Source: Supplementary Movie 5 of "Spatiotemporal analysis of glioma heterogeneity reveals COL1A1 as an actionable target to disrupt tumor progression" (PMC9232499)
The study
The authors examine how cells are arranged and how they move inside high-grade gliomas and at their edges, using histology, gene expression and live imaging of mouse tumours.

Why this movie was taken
It is one of a set filmed at the tumour border in brain slices kept alive in culture. Mouse NPA glioma cells (NRAS-G12V, with p53 and Atrx knocked down; no Col1a1 knockdown) carrying GFP (green) were implanted in the striatum of mice whose own cells all carry membrane tdTomato (red), so that green is tumour and red is normal brain tissue. Brains were taken 19 days after implantation and cut into 300 µm slices. Single panel, laser scanning confocal, one image every 10 min for 186 cycles (about 31 h). No clock or scale bar is printed. The authors divided the field into zones and tracked cells in each, but the zones are not drawn on the movie.

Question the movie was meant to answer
How do glioma cells move at the border with normal brain, and does their movement differ from one zone to another?

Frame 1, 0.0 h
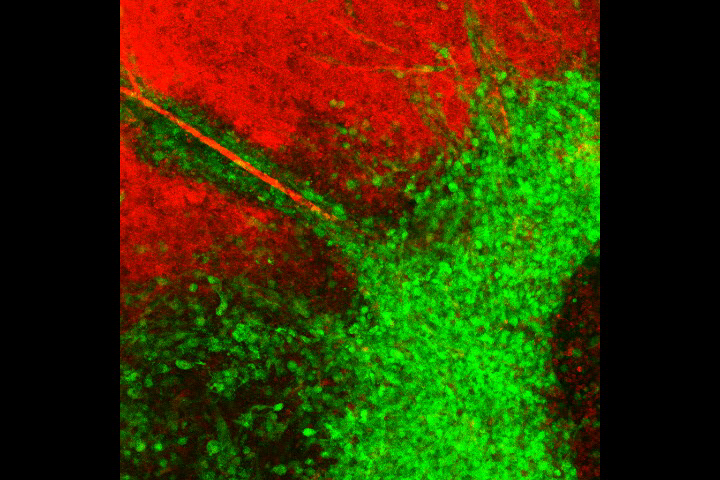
Glioma cells have already built a dense mass in this striatal slice and are entering the host brain by several routes. NRAS-G12V keeps growth signalling on in these cells, while knockdown of p53 removes a brake on division and survival, and Atrx loss disturbs chromatin upkeep. Host neurons, glia and vessels carry membrane tdTomato, so their packed processes form a continuous felt that the GFP-positive tumour cells must displace or thread through.

The border is uneven. In the core, GFP cells touch one another, with only scraps of host membrane between them. Toward the brain, single rounded cells scatter into thinning tdTomato tissue. A straight tdTomato-rich tube, probably a blood vessel, is sleeved by GFP cells far ahead of the mass, and finer strands of tumour cells follow other linear tracks. In other gliomas, perivascular spaces offer such low-resistance paths. A second, looser population, including some elongated cells, occupies a region where host signal is weak. Beside the core lies a GFP-poor pocket holding small round tdTomato cells, perhaps immune cells or a damaged area.

This arrangement records 19 days of growth, not current motion. The filming will test whether cells in core, border and perivascular sleeve move differently, singly or as streams.

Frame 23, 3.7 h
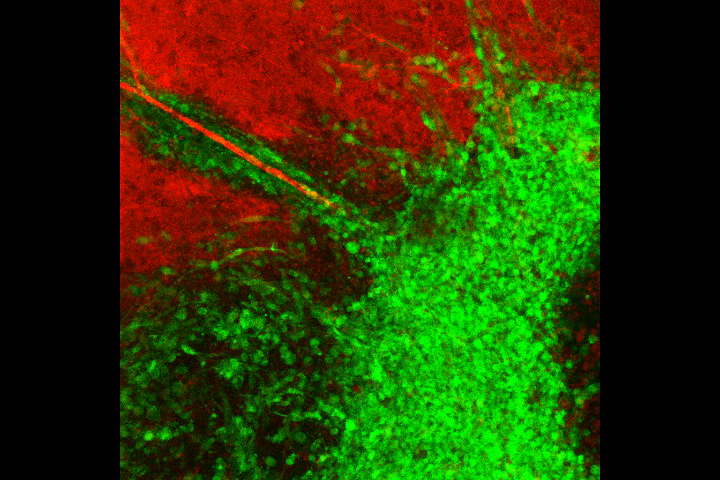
The tumour is already active, but its outline hardly advances: most early change is redistribution of cells, plus infiltration at a few sites. In the core, GFP cells stay tightly packed yet their arrangement is reshuffled at every interval, so these cells are probably motile. The deeper core also drifts as a body toward the vessel root, by about one and a half cell diameters, some three times farther than the host tissue shifts. Growth pressure, collective migration or uneven slice deformation could each carry cells that way.

Where the core meets the GFP-poor pocket, tumour cells enter and the pocket becomes patchier, as expected if it offers little resistance. On the brain side, rounded GFP cells become more evident along the fine linear tracks, forming a short chain. At the rim of the looser population, elongated cells come to lie in arcs along the host boundary, perhaps guided by aligned fibres or by resistance from the neuropil. The perivascular sleeve keeps its width.

The vessel and core edge shift slightly, suggesting slice deformation, so small displacements are not migration. Host tdTomato dims broadly, more likely bleaching or a focus change than tissue loss.

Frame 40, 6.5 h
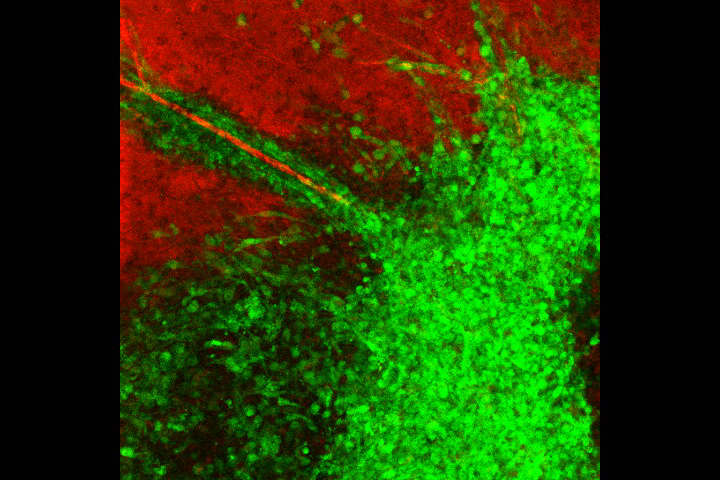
The tumour is filling recesses in its own border more than pushing its whole front into brain. Between the core and the root of the perivascular sleeve, a notch of weakly labelled host tissue becomes populated with GFP cells, joining the two more broadly. Cells probably spread in from both flanks into loosened tissue, although cells rising from deeper in the slice could add to this. The deeper core keeps drifting toward the vessel root at about twice the host's rate, which would also crowd this recess.

The GFP-poor pocket narrows steadily, but the vessel shifts the same way by roughly a third as much. The closure is therefore part tissue displacement and part tumour expansion.

Along the fine tracks in the neuropil, GFP cells now form a slender, elongated file reaching farther from the core, consistent with guided movement. A few isolated cells also appear deeper in brain, by migration or a focus change. Host tdTomato fades by about another tenth, while host tissue newly carried into the field stays bright, so bleaching now explains the loss best. The sleeve stays about as wide, with no clear net flow along it.

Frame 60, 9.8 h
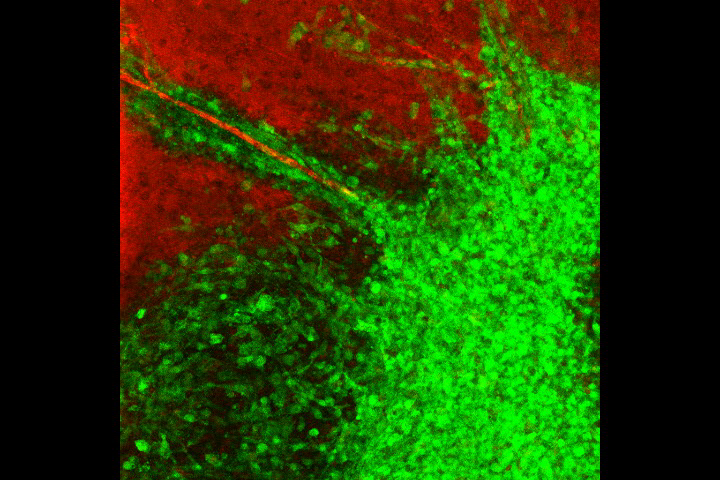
Tumour cells are now travelling differently in different places, and single cells in the neuropil move both toward and away from the vessel, while the main front still barely moves. One lone GFP cell advances toward the vessel until about 7.3 h, parks for nearly two hours, then stretches a process vesselward at 9.2 h. It gives up that direction, rounds and backs off the way it came. As it turns, a second, dimmer cell appears at the edge of the perivascular sleeve and moves out into brain by more than two cell diameters in half an hour. It probably leaves the sleeve, although it could be rising from depth beside it. Stop-and-go movement fits nuclear squeezing through tight host processes, as proposed for other gliomas (PMC5293275).

The fine-track file lengthens until it reaches a cluster farther out, by outward travel or cells joining from that end.

In the looser population, elongated cells near the host boundary lie in clearer concentric arcs, suggesting collective alignment, and the whole population drifts toward the vessel root and core, somewhat farther than the adjoining host.

A GFP-poor patch remains in the notch. The pocket narrows further, again partly by tissue displacement. The core reshuffles while its common drift slows.

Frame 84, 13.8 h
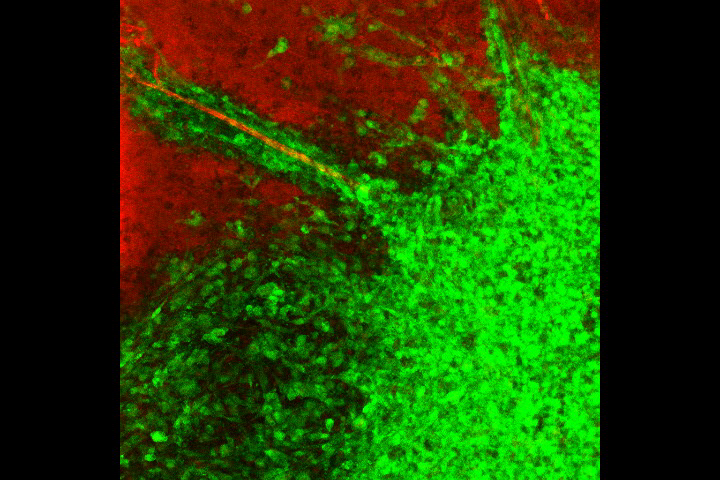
Single cells and guided strands are still carrying the invasion, while the main front stays nearly in place. The dim cell that appeared beside the sleeve crosses the neuropil away from the vessel at about four cell diameters per hour and leaves the field by about 11.5 h. Another dim cell moves out from the vessel side near 13 h, then stops. Against this traffic, a GFP cell (or tight pair) leaves the outlying cluster and heads toward the vessel until about 12.5 h, then stalls with a thin process extended ahead. It moves against the slice's drift, so this is real migration. The process probably probes and grips host tissue before the bulky cell body follows, as in other gliomas.

The second fine track in the neuropil acquires a thin line of GFP cells from about 13 h. Beside the core's brain-side corner, the tumour strand along a second tdTomato-rich track, probably another vessel, becomes more continuous. Inflow, division or a focus change could each contribute. Rounded cells line the notch's brain side, but its GFP-poor centre persists.

The looser population becomes more crowded with aligned spindles and blends into the core's flank. The core still reshuffles, with little drift left. The pocket has almost left the field, so its loss cannot be read as closure.

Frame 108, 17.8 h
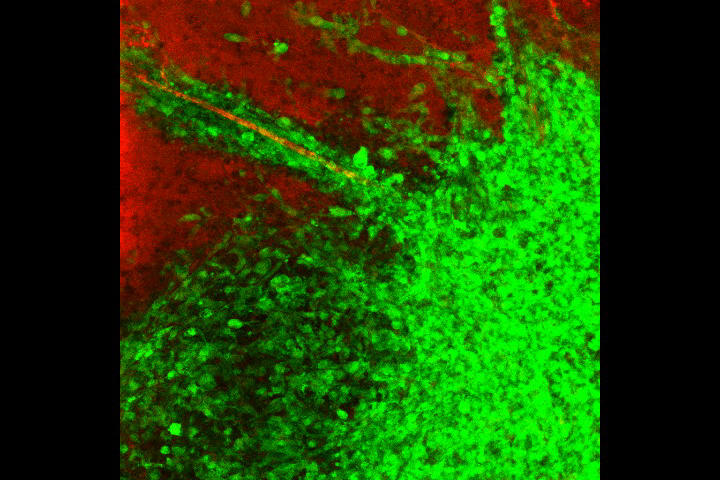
Invasion continues at a few sites, and at the vessel root cells move out beside the vessel rather than along it. There, very GFP-bright cells shift to the vessel's brain side by about 15 h; one then lengthens into a teardrop and stays put. They may be entering the loosened notch tissue, although rounding before division or cells rising into focus is possible. The notch's GFP-poor centre persists.

In the neuropil, the lone cell that had left the cluster loses its leading process between about 15 and 17 h and becomes compact, so its stall now looks like a loss of polarity. A spindle cell enters the field from farther out in brain, then hovers near it with a thin process at each end. The outlying cluster stretches outward into a file, more likely guided migration than rearrangement, and a continuous strand now joins it to the core. On the second fine track, the line of GFP cells is clear at 16 h but thins by 17.8 h.

Below the vessel root, a spindle cell extends across the gap between the looser population and the sleeve. The looser population's border with the core becomes more gradual, suggesting mixing, but bright cells on that side shift together, farther than the vessel, so tissue deformation or coordinated drift contributes. The main front hardly advances.

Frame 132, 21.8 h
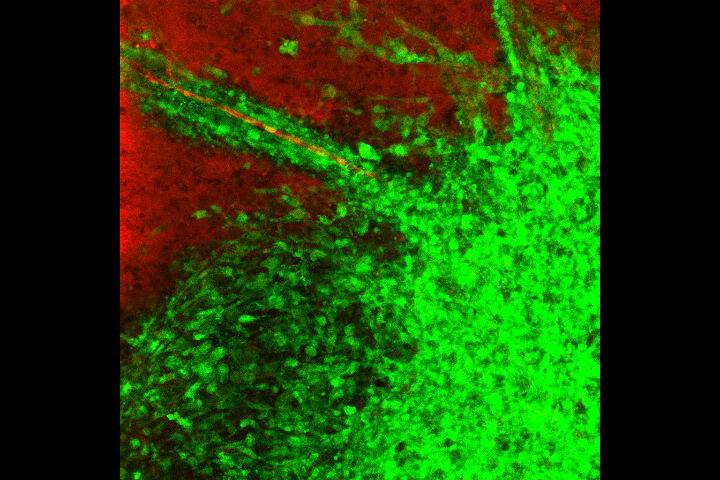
Tumour cells trade places between neuropil and perivascular sleeve while the main front gains little ground. The spindle cell in the neuropil turns just after 17.8 h and moves about three cell diameters toward the vessel within 40 minutes. It rounds at the sleeve's edge for some two hours, then slides along it. Meanwhile two dim, elongated cells move from the sleeve's edge out into brain and beyond the field. Their opposite headings argue against slice drift and against one attractive cue; rising from depth could explain only their first appearance.

The second fine track, thinned at the start, regains a line of GFP cells that converges with the outlying file into a fork. Cells are probably following branching host structures, perhaps small vessels. Along the second tdTomato-rich track beside the core, beaded, rounded cells give way to a smoother cord, suggesting that they stretch and align along it.

In the looser population, spindles form longer, clearer arcs against the host boundary, and one bright round cell grows a protrusion and elongates, as expected of cells adopting a shared axis.

The stalled neuropil cell becomes lumpier but moves only with the slice. The teardrop cell likewise shifts with the vessel and shortens. The notch's GFP-poor centre and a gap between core and looser population near the vessel root remain.

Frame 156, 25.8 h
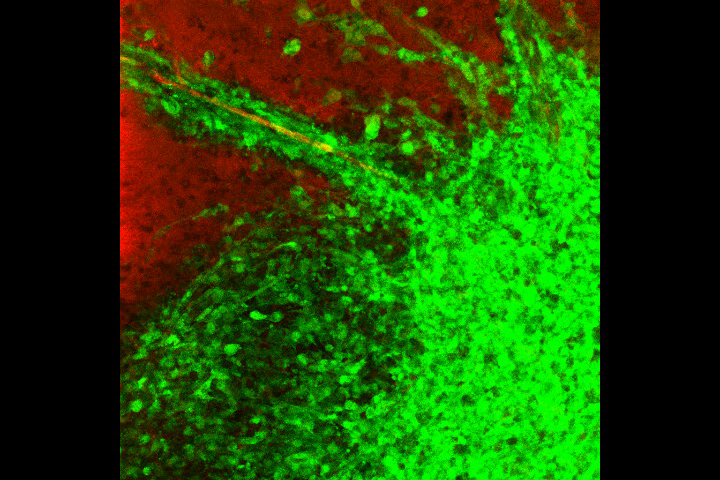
One tumour cell leaves the vessel's sleeve for the brain while another explores the sleeve from outside, and the main front stays nearly fixed. The bright teardrop cell at the vessel root draws away from the vessel, moving about five times farther than the vessel shifts. It stretches with a tapered end facing brain, shortens near 24.8 h and is long again by 25.8 h. Its repolarisation probably lets it probe loosened tissue before its body follows. Farther along, the cell that arrived from the neuropil slides along the sleeve, moves off again by nearly two cell diameters, and rounds at 24 to 25 h. It then elongates back toward the sleeve, so it is a visitor rather than a cell escaping.

A group of cells crosses from the lower arm of the fork to the outlying cluster, after which that arm loses contact with the cluster. The upper arm and its trunk thicken back to the core, suggesting cells joining from the tumour side, although focus may contribute. The smooth cord on the second tdTomato-rich track has broadened and broken up, so its alignment was temporary.

The looser population keeps its arcs, and a spindle cell with a long, thin process lies along them in host tissue. The notch's GFP-poor centre shrinks but persists, as does the gap beside the core. The stalled neuropil cell stays compact.

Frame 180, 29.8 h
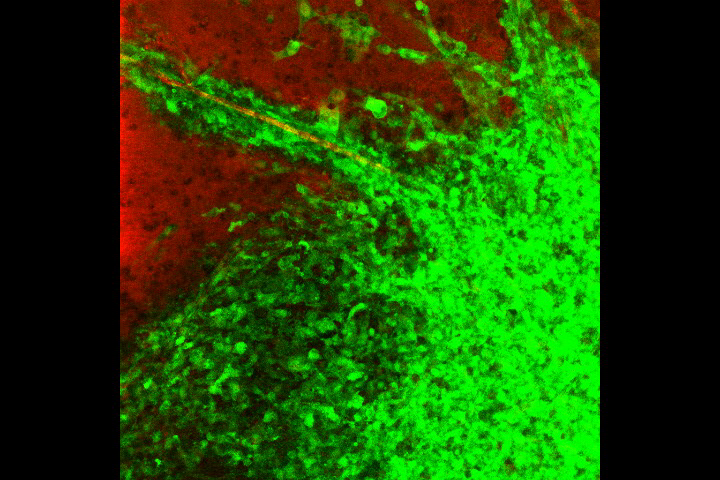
A wandering tumour cell joins the vessel's sleeve and a stalled one resumes movement, so invasion still proceeds cell by cell while the main front holds. The neuropil visitor reaches for the sleeve with a tapered end, touches it near 26.7 h and merges into its outer layer by about 27.5 h. The sleeve therefore gains cells from brain as well as losing them to it.

The other neuropil cell, compact for many hours, grows a process from about 28 h and by 29.8 h is stretched toward the vessel with a second, thin extension behind. Its loss of polarity was therefore reversible: a long pause, not arrest. A neighbour above it also elongates.

The former teardrop cell rounds near 27.2 h, becomes lobed and keeps moving toward brain, about four times farther than the vessel shifts, so its exit is confirmed. Next to it, a GFP-bright bulge pushes out of the sleeve, where more cells may be leaving. The notch's host-rich patch and the gap beside the core persist.

The second arm of the fork reaches a formerly separate outlying cell, by migration or a focus change.

Inside the looser population, long arcs break into shorter, differently oriented cells, although those lining the host boundary stay aligned. The spindle in host tissue gives way to separate pieces, by retraction or a focus change.

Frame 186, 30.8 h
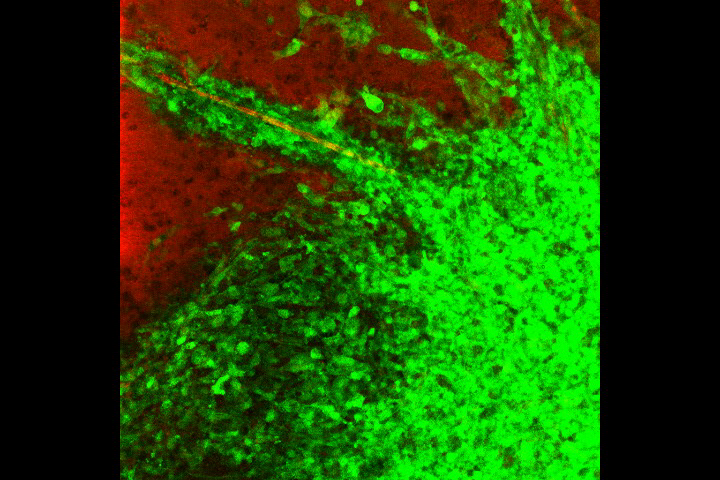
Tumour cells at the border switch shape within an hour while the main front stays put. The former teardrop cell narrows progressively from about 30.3 h, and by 30.8 h it has a tapered process toward brain and a rounded rear. Its body advances only slightly, so it has probably repolarised and begun probing before another step. The lone neuropil cell likewise stays stretched toward the vessel but gains little ground, and its trailing extension becomes less distinct. The sleeve's bulge becomes irregular without clearly releasing cells, so an exit there is unproven.

In the looser population, a curved cell shortens into a compact body while thin spindles stay clear along the host boundary, so single cells change shape within a lasting alignment; focus may contribute. GFP cells encroach on the gap beside the core without closing it.

Across this recording, lone cells pause, reverse and repolarise, cells both leave and join the vessel's sleeve, strands follow tracks, and boundary spindles keep a shared axis. The core reshuffles on top of a common drift that was strongest in the first hours. Movement thus differs by zone, though separating migration from tissue displacement in the core would need single-cell tracking.

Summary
Glioma cells surround a host vessel, scatter through neuropil and form a looser spindle-rich population beside a dense core. The GFP-positive core, presumably still dividing under NRAS-G12V, barely advances into brain once host drift is allowed for, although its cells rearrange throughout. Its deeper part also drifts together toward the vessel root, by about three cell diameters in the first 10 h, faster than the host. Growth plus slice deformation narrow recesses along its border.

Invasion proceeds at selected places. Files along fine tracks lengthen from 3.7 to 9.8 h, join an outlying cluster to the core by 17.8 h and fork by 21.8 h; the lower arm then loses the cluster by 25.8 h. Neuropil cells move both ways. One advances, parks for nearly two hours and backs away by 9.8 h, as another moves out from the vessel's sleeve. Further cells leave the sleeve's edge near 13 and 18 h. One arrives from brain at 18.5 h, skirts the sleeve, moves off and joins it by about 27.5 h. Another stalls after 12.5 h, is compact by 17 h and extends processes again from 28 h. At the vessel root, a GFP-bright teardrop cell leaves the sleeve after 21.8 h and repolarises toward brain by 30.8 h. Spindles in the looser population align along the host boundary and stay so, while inner arcs shorten by 29.8 h.

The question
The movie answers this partly: movement does differ by zone. Isolated cells move in bursts of up to about four cell diameters per hour, with pauses and reversals. Their headings are mixed, toward and away from the vessel, so no single attractive direction governs them. Track-associated cells extend as strands. The looser population drifts together at about twice the vessel's rate, with a lasting shared axis at its rim. The core combines local reshuffling with a common drift that fades after about 10 h. The sleeve exchanges cells with the brain but shows no clear net flow along its length.

Absolute speeds cannot be judged, because there is no scale bar and the authors' zones are not drawn. In related work on these NPA cells, flocks, streams and swarms are told apart by the preferred angles of cell velocity (PMC11095212). A shared tissue drift would give one preferred angle and mimic a flock, so it must be subtracted before the core is called collective. Cells may also change depth.

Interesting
Lone cells lose and regain polarity, one after about 11 h of compactness. They may wait for host matrix to loosen, or pause to divide. I am confident of the shape changes, but not the cause. Volumetric imaging with cell-cycle and actin reporters, plus inhibition of myosin or matrix proteases, would separate these.

The sleeve is a place of exchange rather than a one-way road. In another glioma line in brain slices, cells near vessels were no more motile than cells away from them (PMC6818150), which fits cells leaving and rejoining it here. I am confident that a cell joins and that the teardrop leaves; the dimmer exits could include cells rising from depth. Three-dimensional tracking would settle them.

The sleeve's GFP becomes denser while the tdTomato-rich tube dims. The tube hardly narrows, and it fades about as much as the bleaching host, so vessel compression is not shown. Endothelial and basement-membrane staining would test it; slices lack blood flow, so perfusion needs imaging in live mice.

Small GFP-poor spots become conspicuous in the core by 17.8 h and persist to 30.8 h. They could be infiltrating host cells, dying tumour cells or fluid spaces. Their presence is moderately certain, although GFP saturation exaggerates contrast. Death dyes and immune markers would identify them.

